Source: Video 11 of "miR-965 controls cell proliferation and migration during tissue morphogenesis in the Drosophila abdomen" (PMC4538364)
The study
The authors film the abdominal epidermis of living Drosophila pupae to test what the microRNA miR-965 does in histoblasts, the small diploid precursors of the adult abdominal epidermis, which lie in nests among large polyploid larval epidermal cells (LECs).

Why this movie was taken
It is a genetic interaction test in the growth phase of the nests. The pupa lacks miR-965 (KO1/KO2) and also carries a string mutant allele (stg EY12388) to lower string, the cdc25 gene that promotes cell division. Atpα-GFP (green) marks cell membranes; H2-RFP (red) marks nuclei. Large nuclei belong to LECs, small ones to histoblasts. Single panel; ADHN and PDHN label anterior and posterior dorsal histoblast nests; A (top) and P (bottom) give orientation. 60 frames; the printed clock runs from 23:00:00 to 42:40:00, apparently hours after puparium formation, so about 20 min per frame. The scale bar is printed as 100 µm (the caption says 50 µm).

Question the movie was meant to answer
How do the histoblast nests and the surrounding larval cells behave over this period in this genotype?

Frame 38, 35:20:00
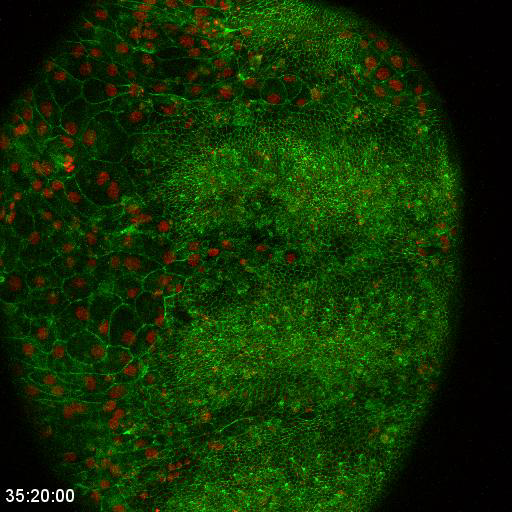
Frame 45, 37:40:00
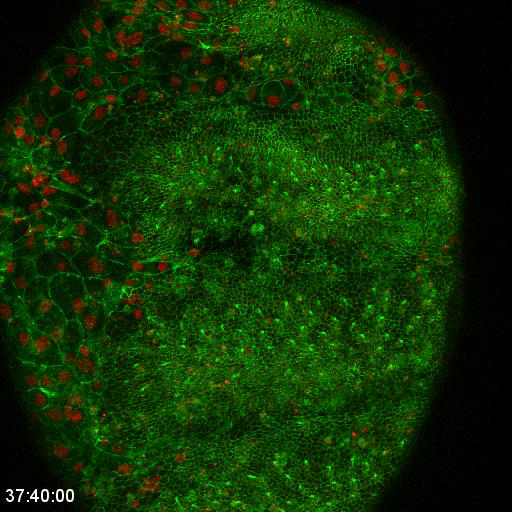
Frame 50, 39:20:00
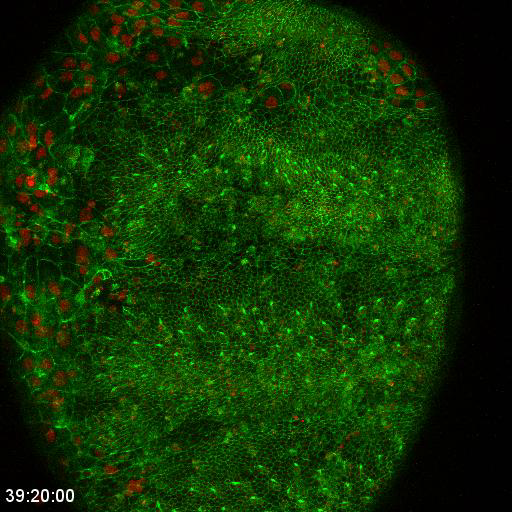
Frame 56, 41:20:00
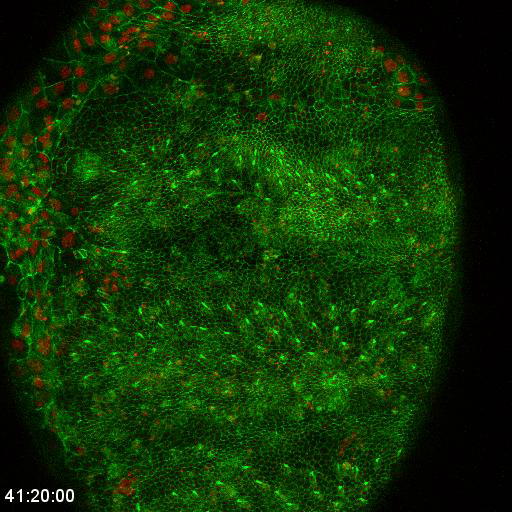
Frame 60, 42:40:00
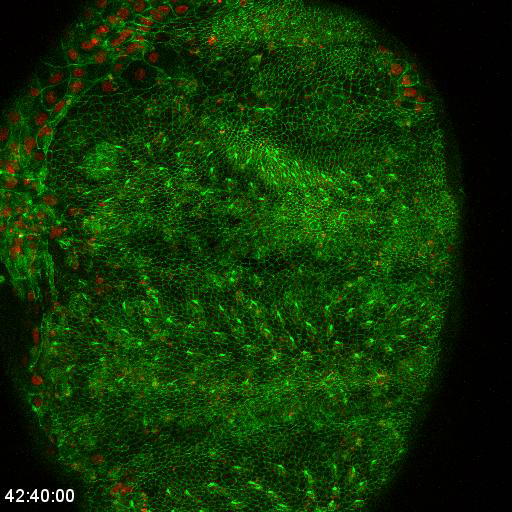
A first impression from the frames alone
Large rounded speckled Atpα-GFP body drifts against the flow of the histoblast sheet. Seen: a rounded patch spanning many histoblasts, tens of micrometres across by the printed bar, comes into view near the front at 39:00–39:40. It enlarges and shifts slightly away from the midline while the mesh beside it moves toward the midline. Known: pupal fat-body cells are free, large and rounded, and can move actively toward epithelial damage. Inference: its size suits a fat-body cell pressed against the epidermis better than a single hemocyte, and its position near a front losing LECs may reflect recruitment or simple trapping. An extruded LEC or a hemocyte cluster full of debris remains possible.

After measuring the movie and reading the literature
A large cell-sized body slides beneath pupal skin
Late in one movie, one round green body about 40 micrometres across stays in view for over three hours and creeps the opposite way to the skin cells around it; it may well be one of the loose fat cells already known to drift inside fly pupae, but nothing in the movie labels fat.

What cannot be tested comes first. There are no z-sections, no marker for fat or blood cells, and only one frame every 20 minutes. Identity and cause of motion therefore rest on inference, from one body in one pupa.

The body itself is real. From 39:00-39:20 a rounded, speckled green patch sits just behind the front between histoblasts and the last larval cells, and it stays in 11 of 11 frames to the end. In 7 of 7 frames tested it is stronger than 400 random places on the sheet. It is present in luma, though colour compression squares some edges. Its width is 28-35 um up to frame 56 and 37-43 um afterwards, using the printed 100 um bar, which larval nuclear size supports.

It also moves against the sheet. Neighbouring mesh moved about 38 um toward the midline over frames 50-60; the body moved 16-28 um away, depending on the method, with a nearly still phase in the middle. If it lies under the skin, mesh seen over it should move with the neighbours. A coarse test agreed in the last three steps. A stricter one agreed cleanly in only 3 of 10 steps, favoured the neighbours' motion in 8 of 10, and at the first step followed the body instead. Separate planes are likely, not proven. A few similar patches appear elsewhere, mostly for one frame.

A fat-body cell is the likeliest identity, about 65%. Pupal fat cells are giant, separate and mobile, swim at random in unwounded pupae including the abdomen, and lie beneath the abdominal epithelium. Against this, no red nucleus was found in 7 of 7 frames; imaging only the top of the cell could explain that but is untested. Its net speed, about 0.1 um/min, is far below the published 2.3 um/min path speed. An oenocyte cannot be excluded. A dying larval cell or blood-cell cluster fits less well, having no red debris.

Recruitment to the losing front is not supported: the nearest larval nucleus was 37 um away at frame 49 and 81 um at frame 60.

The paper does not report it. Figure 5 and its supplement 5 plot penetrance and nest speed; supplement 4 has a 42 h still that seems to show it faintly, unlabelled. None of five other movies can test it. What is new is only the later stage and the lingering, so this is probably an incidental view of known behaviour, of low interest.

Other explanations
1. Larval oenocyte or other large internal cell: about 12%. For: large and internal. Against: nothing specific; fat cells are far commoner (established knowledge).
2. Extruded larval epidermal cell, whole or debris: about 8%. For: first seen 37 um from a larval nucleus; size fits. Against: no red nucleus or bright fragments; persists over 3 h.
3. Hemocyte cluster with debris: about 5%. For: small round bright cells occur elsewhere (near 256,227, frame 45). Against: this body is much wider, with no red debris.
4. Patch within the sheet (brighter or folded histoblasts): about 6%. For: inside-mesh matches are weak in most steps, and at step 50 texture moved with the body. Against: it moves opposite to all scored neighbours, and mesh moved independently at 56-58.
5. Focus or compression artefact: about 4%. Blocks shape edges, but it is in luma in 11 of 11 frames. Successive different cells at one bulge cannot be excluded and would undo the drift claim.

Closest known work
Nearest: PMC12148041 (passages opened): fat-body cells swim by random walk in unwounded pupae, including the dorsal abdomen at 2.3 um/min. Same: large free cells moving independently of the skin with no wound. Differs: 16 h, labelled, much faster.
PMC6113741 (passages opened): giant dissociated pupal fat cells swim to epidermal wounds, plug them and help clear debris. Differs: labelled cells, laser wounds, mainly ventral thorax.
PMC3314956 (passages opened): abdominal LEC replacement; fat body seen under the epithelium after tearing. Differs: no single cell followed.
Left as new: only the later stage (39-43 h) and the slow, lingering position under a new histoblast sheet, in one unlabelled body.

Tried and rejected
Green-channel tracking locked onto other objects in frames 47-49, so luma with a fixed window was used. Stricter inside-mesh test: clean in 3 of 10 steps only, so the two-planes claim was lowered. Transient-patch detector: also finds bristles, debris and round cells, so it gives no clean count. esg-GFP movies: cannot show the body. Caption scale of 50 um: rejected. Recruitment to the front: distance test came out against it.

